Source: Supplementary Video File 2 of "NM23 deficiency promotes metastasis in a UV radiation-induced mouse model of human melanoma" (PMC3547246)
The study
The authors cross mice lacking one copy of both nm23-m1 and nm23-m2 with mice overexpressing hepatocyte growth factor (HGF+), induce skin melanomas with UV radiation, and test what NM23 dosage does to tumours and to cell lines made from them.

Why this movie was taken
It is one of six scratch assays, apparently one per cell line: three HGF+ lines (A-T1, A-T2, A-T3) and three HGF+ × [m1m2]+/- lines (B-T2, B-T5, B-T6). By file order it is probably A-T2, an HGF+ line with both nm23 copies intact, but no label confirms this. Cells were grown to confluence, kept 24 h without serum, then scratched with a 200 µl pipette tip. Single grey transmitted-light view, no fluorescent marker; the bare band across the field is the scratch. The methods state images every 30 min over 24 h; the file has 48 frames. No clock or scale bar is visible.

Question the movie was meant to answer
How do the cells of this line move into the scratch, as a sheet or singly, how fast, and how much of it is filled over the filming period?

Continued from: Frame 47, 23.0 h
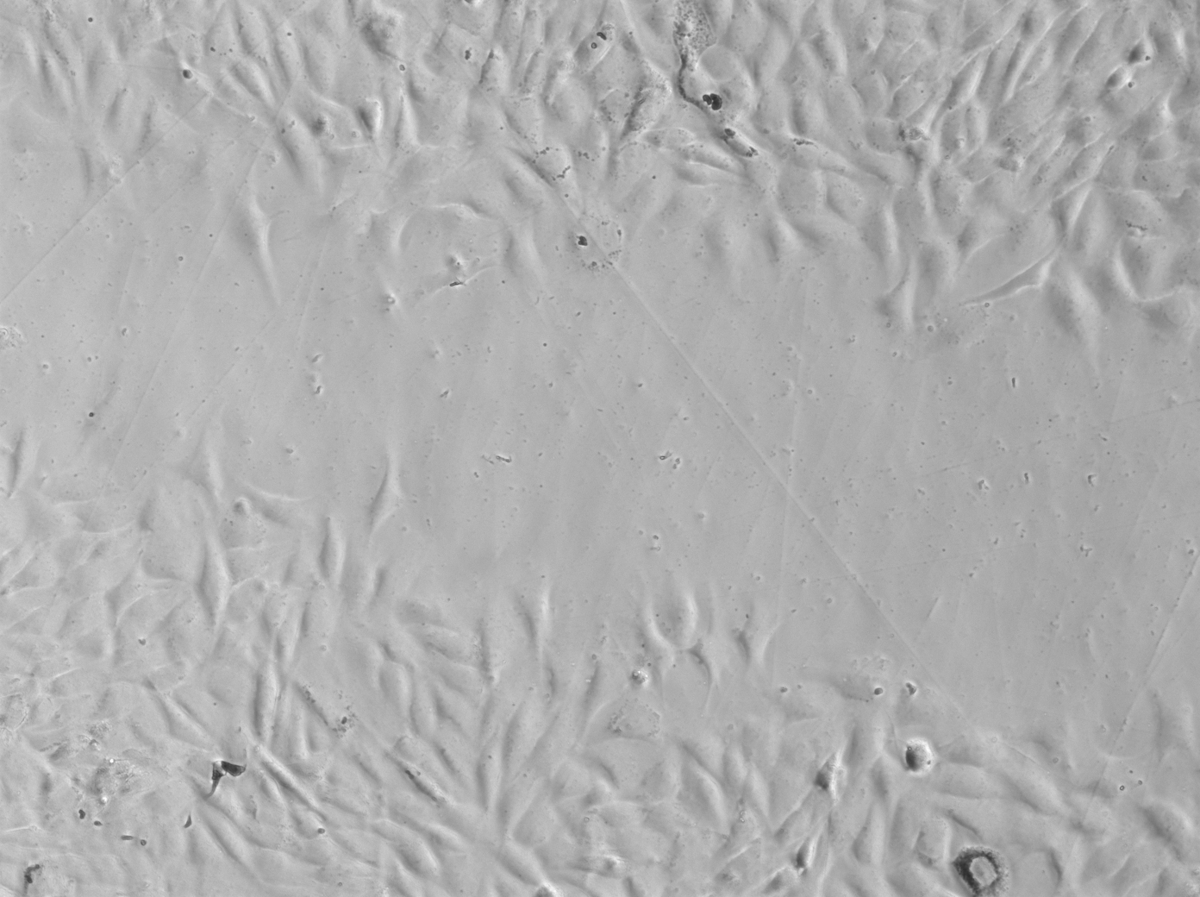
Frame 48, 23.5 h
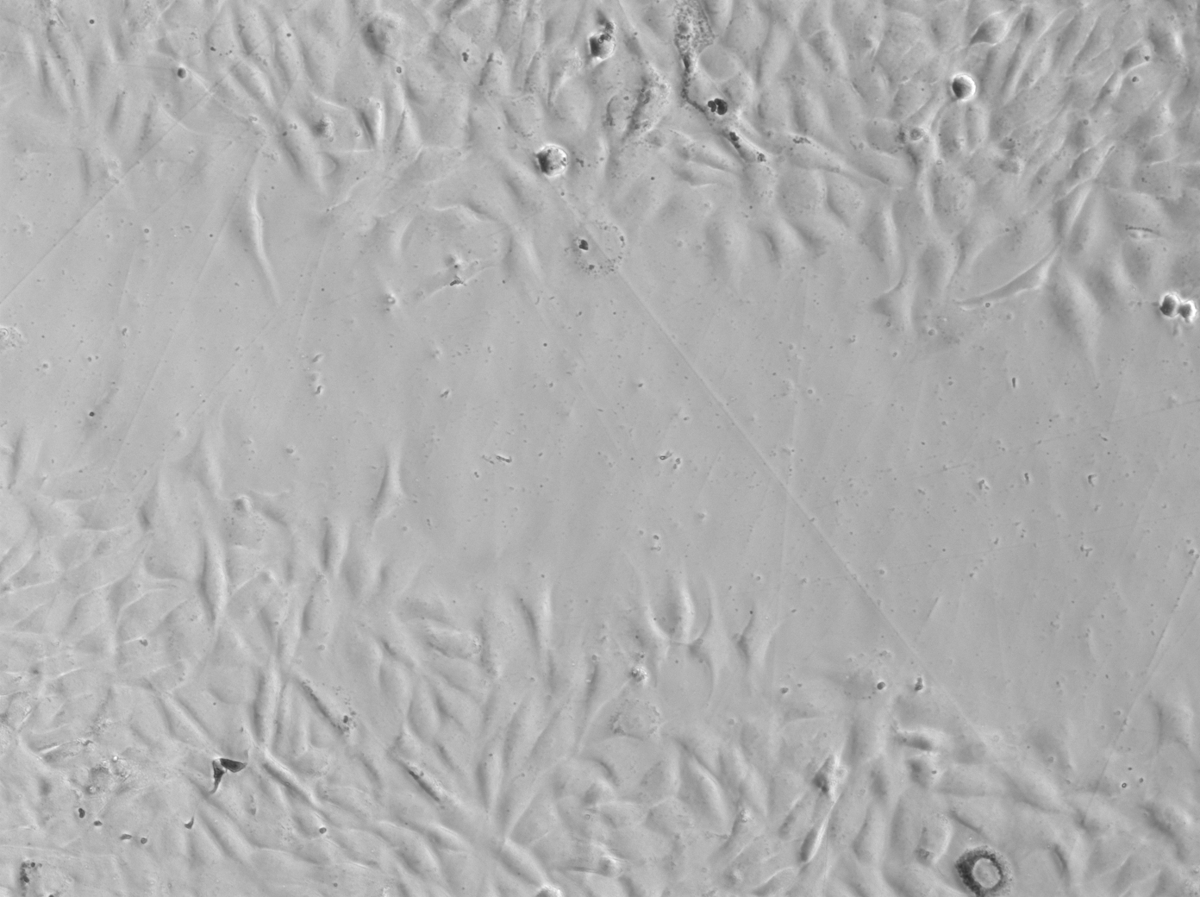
At the end of filming, the line is still cycling. On the upper margin, a flat cell whose granules ringed a clear, probably nuclear area rounds up within half an hour. The granules gather inside the rounded body, so they are probably pigment or engulfed material rather than surface debris. Farther along that edge, a bright pair replaces flat cells, probably a division completed between frames, and a cell deeper in the monolayer rounds up. Behind the lower margin, the cell that was round at 23.0 h gives way to two flatter bodies, probably respreading daughters. The lone lower leader broadens slightly and the upper leaders hold position; half an hour is too short to tell whether they have stopped.

Over 23.5 h, the two margins together filled a little under half of the gap. Each moved as a ragged front of independently shaped cells, most still close to neighbours, with gains that were often lost and remade. Because cells went on dividing after starvation, this gain cannot be credited to migration alone. One line cannot show whether NM23 dosage limits its motility.

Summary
These probable A-T2 melanoma cells invade free substrate as a loose, uneven front, while continued division supplies cells behind and within it. Freed edge cells reshape by 0.5 h, extend processes by 2 h and bring bodies forward by 3.5 h. Protrusions often retract or turn, probably because front-rear polarity is unstable. Edge cells also round up, divide and respread, losing ground or gaining it according to where daughters re-form adhesions (clear at 9.5, 17.5 and 21–23 h).

These reversals hide a steady advance. Against fixed marks on the dish, the gap is about 15% narrower by 5.5 h, 25% by 12.5 h, a third by 17.5 h and 46–49% by 23.5 h. The front is slower in the middle of filming (about 1.4% of the starting gap per hour from 5.5 to 16 h) and faster afterwards (about 2.3% per hour from 16 to 23 h), when many daughters are respreading at the edge; whether they cause the speed-up is not shown. In melanoma cells, autocrine HGF-Met signalling can promote motility and proliferation and lower E-cadherin (PMC6321285), which would fit a loose, cycling front, but none of this was measured here.

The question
The movie answers it partly. The cells advance as a loosely connected front of individually moving spindles, neither a tight sheet nor mainly dispersed single cells. Neighbours' movements agree only over about one cell length, yet cells a few rows back also drift forward, at roughly half the edge speed, so the monolayer follows its edge. A nearly isolated cell at 17.5 h and a lone leader at 23.5 h are exceptions. A little under half of the gap fills, about 2% of its starting width per hour; the lower margin contributes slightly more than the upper, and each advances roughly two cell lengths. Without a scale bar I cannot give µm/h. Closure is incomplete, and division prevents crediting it all to migration. Line identity is unconfirmed, and one line cannot reveal an NM23 effect.

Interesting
First, division persists after serum starvation: bright round cells repeatedly become pairs that flatten, from the first two hours onward. Autocrine HGF-Met signalling could sustain it, but whether serum was returned for filming is not stated. I am confident about division, not its cause. Repeat in defined serum-free medium with a Met inhibitor, EdU labelling, and mitomycin C to separate proliferation from migration.

Second, mitosis appears to reset edge-cell polarity: some daughters respread along the margin (9.5 h), others across it (17.5, 23 h). In other cells, retraction fibres lead daughters back into the mother's footprint, and activated Ras-ERK lets them escape it (PMC7614879). As Met can signal through ERK, such escape could help daughters gain ground here; that is a guess. Sisters were not always traceable. Track nuclear and actin reporters through division, and perturb ERK, cadherins or integrins.

Third, two dark cells behind the lower margin look pigmented. One keeps dense granules around a clear, probably nuclear area to the end. The other, branched, remodels its processes for hours, then its rear process beads at 17.5 h and breaks into fragments by 19.5 h, leaving a dense, compact body at 23.5 h. Melanomas in HGF mice contain heavily pigmented epithelioid and dendritic cells (PMC5578037), so both could be tumour cells; macrophages carried over from the tumour are the alternative. The breakup suggests late degeneration or severing, but does not prove death. Stain for melanin, a melanocyte marker and F4/80, with a viability dye.

